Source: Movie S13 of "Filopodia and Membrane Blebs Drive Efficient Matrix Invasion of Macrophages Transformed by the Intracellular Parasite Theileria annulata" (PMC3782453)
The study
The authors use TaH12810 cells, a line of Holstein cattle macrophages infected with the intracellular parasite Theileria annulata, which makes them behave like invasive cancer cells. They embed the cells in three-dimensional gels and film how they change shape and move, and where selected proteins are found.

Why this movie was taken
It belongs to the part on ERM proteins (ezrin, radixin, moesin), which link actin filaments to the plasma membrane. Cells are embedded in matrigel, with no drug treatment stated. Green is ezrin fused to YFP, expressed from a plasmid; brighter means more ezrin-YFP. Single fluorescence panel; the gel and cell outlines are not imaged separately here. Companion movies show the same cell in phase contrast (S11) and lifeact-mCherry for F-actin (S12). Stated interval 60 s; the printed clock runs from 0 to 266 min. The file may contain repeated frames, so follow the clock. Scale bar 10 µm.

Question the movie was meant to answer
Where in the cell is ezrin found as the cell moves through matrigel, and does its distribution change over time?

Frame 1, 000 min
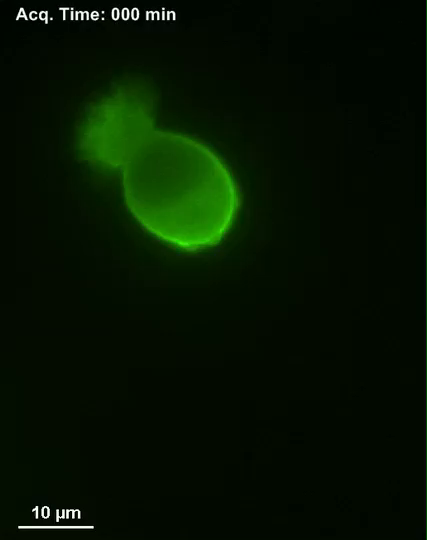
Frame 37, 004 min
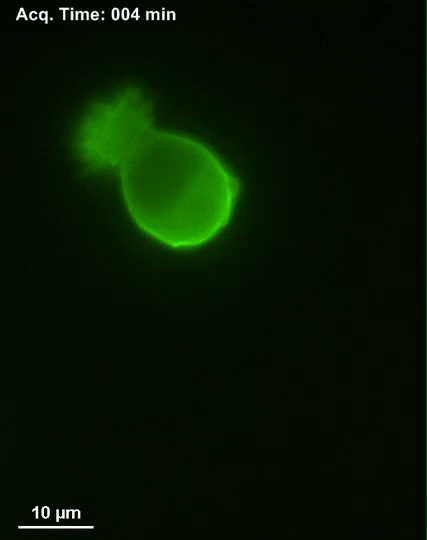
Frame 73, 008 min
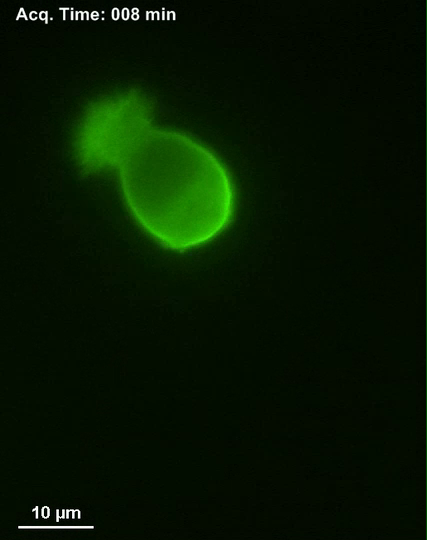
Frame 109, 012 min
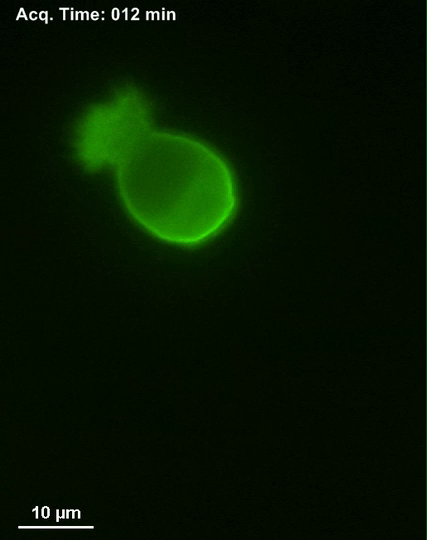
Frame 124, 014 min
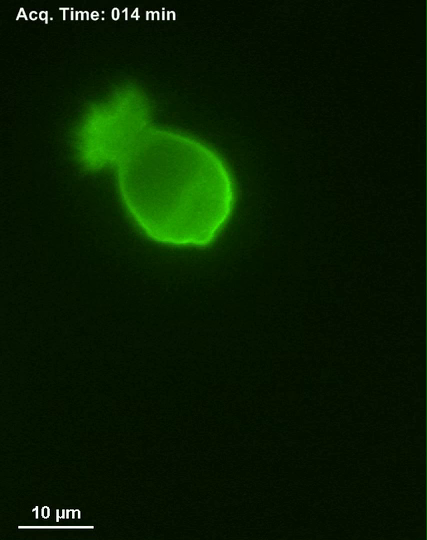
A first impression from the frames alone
Mother stalls behind a lobe, while her smaller daughter passes most of her bulk forward at nearly the same place. Seen: the mother keeps a body about 15 µm across behind a narrow neck for over 40 min without advancing, then withdraws the lobe and divides. The daughter, about 11 µm across by 206-211 min, builds a similar lobe and neck close to the same spot and empties her rear through it by 266 min. Inference: division may help invasion by halving the volume, and perhaps the nuclear size, that must fit through a fixed gap in the gel. The mother may simply have stalled because she was approaching mitosis. The gel gap itself is not imaged here.

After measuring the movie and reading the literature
Cell pauses, divides, then its daughter squeezes onward
In one film, a parasite-transformed cow macrophage waits behind a spiky lobe pushed into the gel, pulls the lobe back and divides, and one daughter then squeezes forward close by, which may be no more than an ordinary pause for cell division.

What cannot be decided. The size claim needs a cell-cycle marker, a measured gap and many cells. None is available. This is 1 mother, 1 in-focus daughter and 1 blurred sister; the cause of the stall is inferred.

What is seen. A macrophage with a body of about 16.5 x 13.6 µm sits behind a spiky lobe. The lobe holds at 73-81 µm2 to about 31 min and falls to 29 µm2 by 76 min; the body creeps about 2.3 µm and then settles back. She rounds, loses her visible nucleus by about 71-86 min, and is dividing at 121 min. From about 166 min the daughter pushes out a lobe. Her rear body is 10.6 µm at 206 min, 9.2 at 226 and about 4 at 246 by eye, and only a tail remains at the end. Phase contrast shows that this is real movement. The two necks lie about 4 µm apart in projection.

Evidence against a fixed gap. Her neck widened from about 7-8 to 10-11 µm as she withdrew, and the daughter's was equal or narrower at matching thresholds. The sister left by another route. The S7 cell waits over 90 min with a lobe and passes without dividing; the S14 cell takes about 30 min.

Evidence against my own reading. For the first 30-40 min there is no clear rounding, and the lobe stays extended and rich in actin, as expected of a cell still trying to advance. The 2 cells seen to pass in S7 and S14 were small, about 11-11.5 µm, so no mother-sized passage is known here. An old cavity persists in the gel, so stable gaps are possible. Neck widths depend on threshold and blur.

What is known. The source paper describes stop-and-go invasion limited by the nucleus and, in the passages and figures opened, no division of this cell. The nearest work finds S/G2 cells slower than G1 cells under confinement (PMC6627020); in collagen nearly all HT1080 cells withdraw protrusions before dividing (PMC4872764); confined epithelial cells leave to divide and their daughters return (PMC4696517). What is left is one example in a Theileria-transformed macrophage. I give an ordinary mitotic pause about 70%, late-cycle slowing 15%, size release 10% and other causes 5%.

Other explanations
(a) Size release, the mother too large for the gap: about 10%. FOR: her nucleus never entered the lobe; the 1 daughter measured was 10.6 µm; 0 mother-sized passages were seen among 2 close-up cells; the actin-rich lobe kept pushing for 30-40 min without mitotic signs. AGAINST: neck widened without passage; the daughter's neck was equal or narrower; the sister left elsewhere; the two necks differ by about 4 µm. (b) Late-cycle slowing through nuclear size or softness, before visible rounding: about 15%; fits the early stall and cannot be separated from the main reading without a marker. S/G2 HT1080 cells are 42% slower than G1 in confining collagen (PMC6627020). (c) Other reasons for the stall, such as an ordinary long lobe phase by chance as in S7: about 5%. (d) Path memory, the daughter following gel loosened by the mother: a possible added contribution, not exclusive, about 15%; 1 of 2 sisters fits and 1 left elsewhere. (e) Focus loss mimicking emptying: under 3% for 206-246 min, because phase shows the body itself shrinking while still sharply outlined.

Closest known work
Nearest opened: PMC6627020 (keyword passages): Fucci HT1080 cells in confining collagen, S/G2 cells 42% slower than G1, nuclear area 53% larger in 3D; same idea that cycle stage affects passage, but no mother and daughter followed at one spot in the passages read. PMC4872764 (keyword passages): >95% of HT1080 cells withdraw protrusions before dividing in 3D collagen; same behaviour, other cells and gel. PMC4696517 (keyword passages): MDCK cells leave tight micropillar gaps to divide and both daughters return; similar sequence, epithelial. PMC3782453 (source): stop-and-go squeezing limited by the nucleus, no division. PMC7423972, PMC7063569: abstracts only. What is left as new: one example in a Theileria-transformed macrophage, in which mother and daughter invade within about 4 µm of each other. A search on Theileria, mitosis and invasion found no report of it.

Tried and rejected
Whole-mask area and summed brightness: blurred sister and defocus inflate both after 121 min. Zero necks at 50% threshold and 'nan' lobes: mask breaks at the dark nucleus or the seed falls outside. Ring fits on the mitotic mother (residual 0.65 µm) and on the daughter at 236 min (4.9 µm against about 7 by eye). Drift from the 'top' patch: moving cells enter it. S4: scale too small for cell size or cycle stage. My earlier statements that rounding starts by 31 min and that the mother shows no movement at all were withdrawn after rechecking the numbers; the claim that the gel simply closes was weakened by the lasting oval cavity in a check.

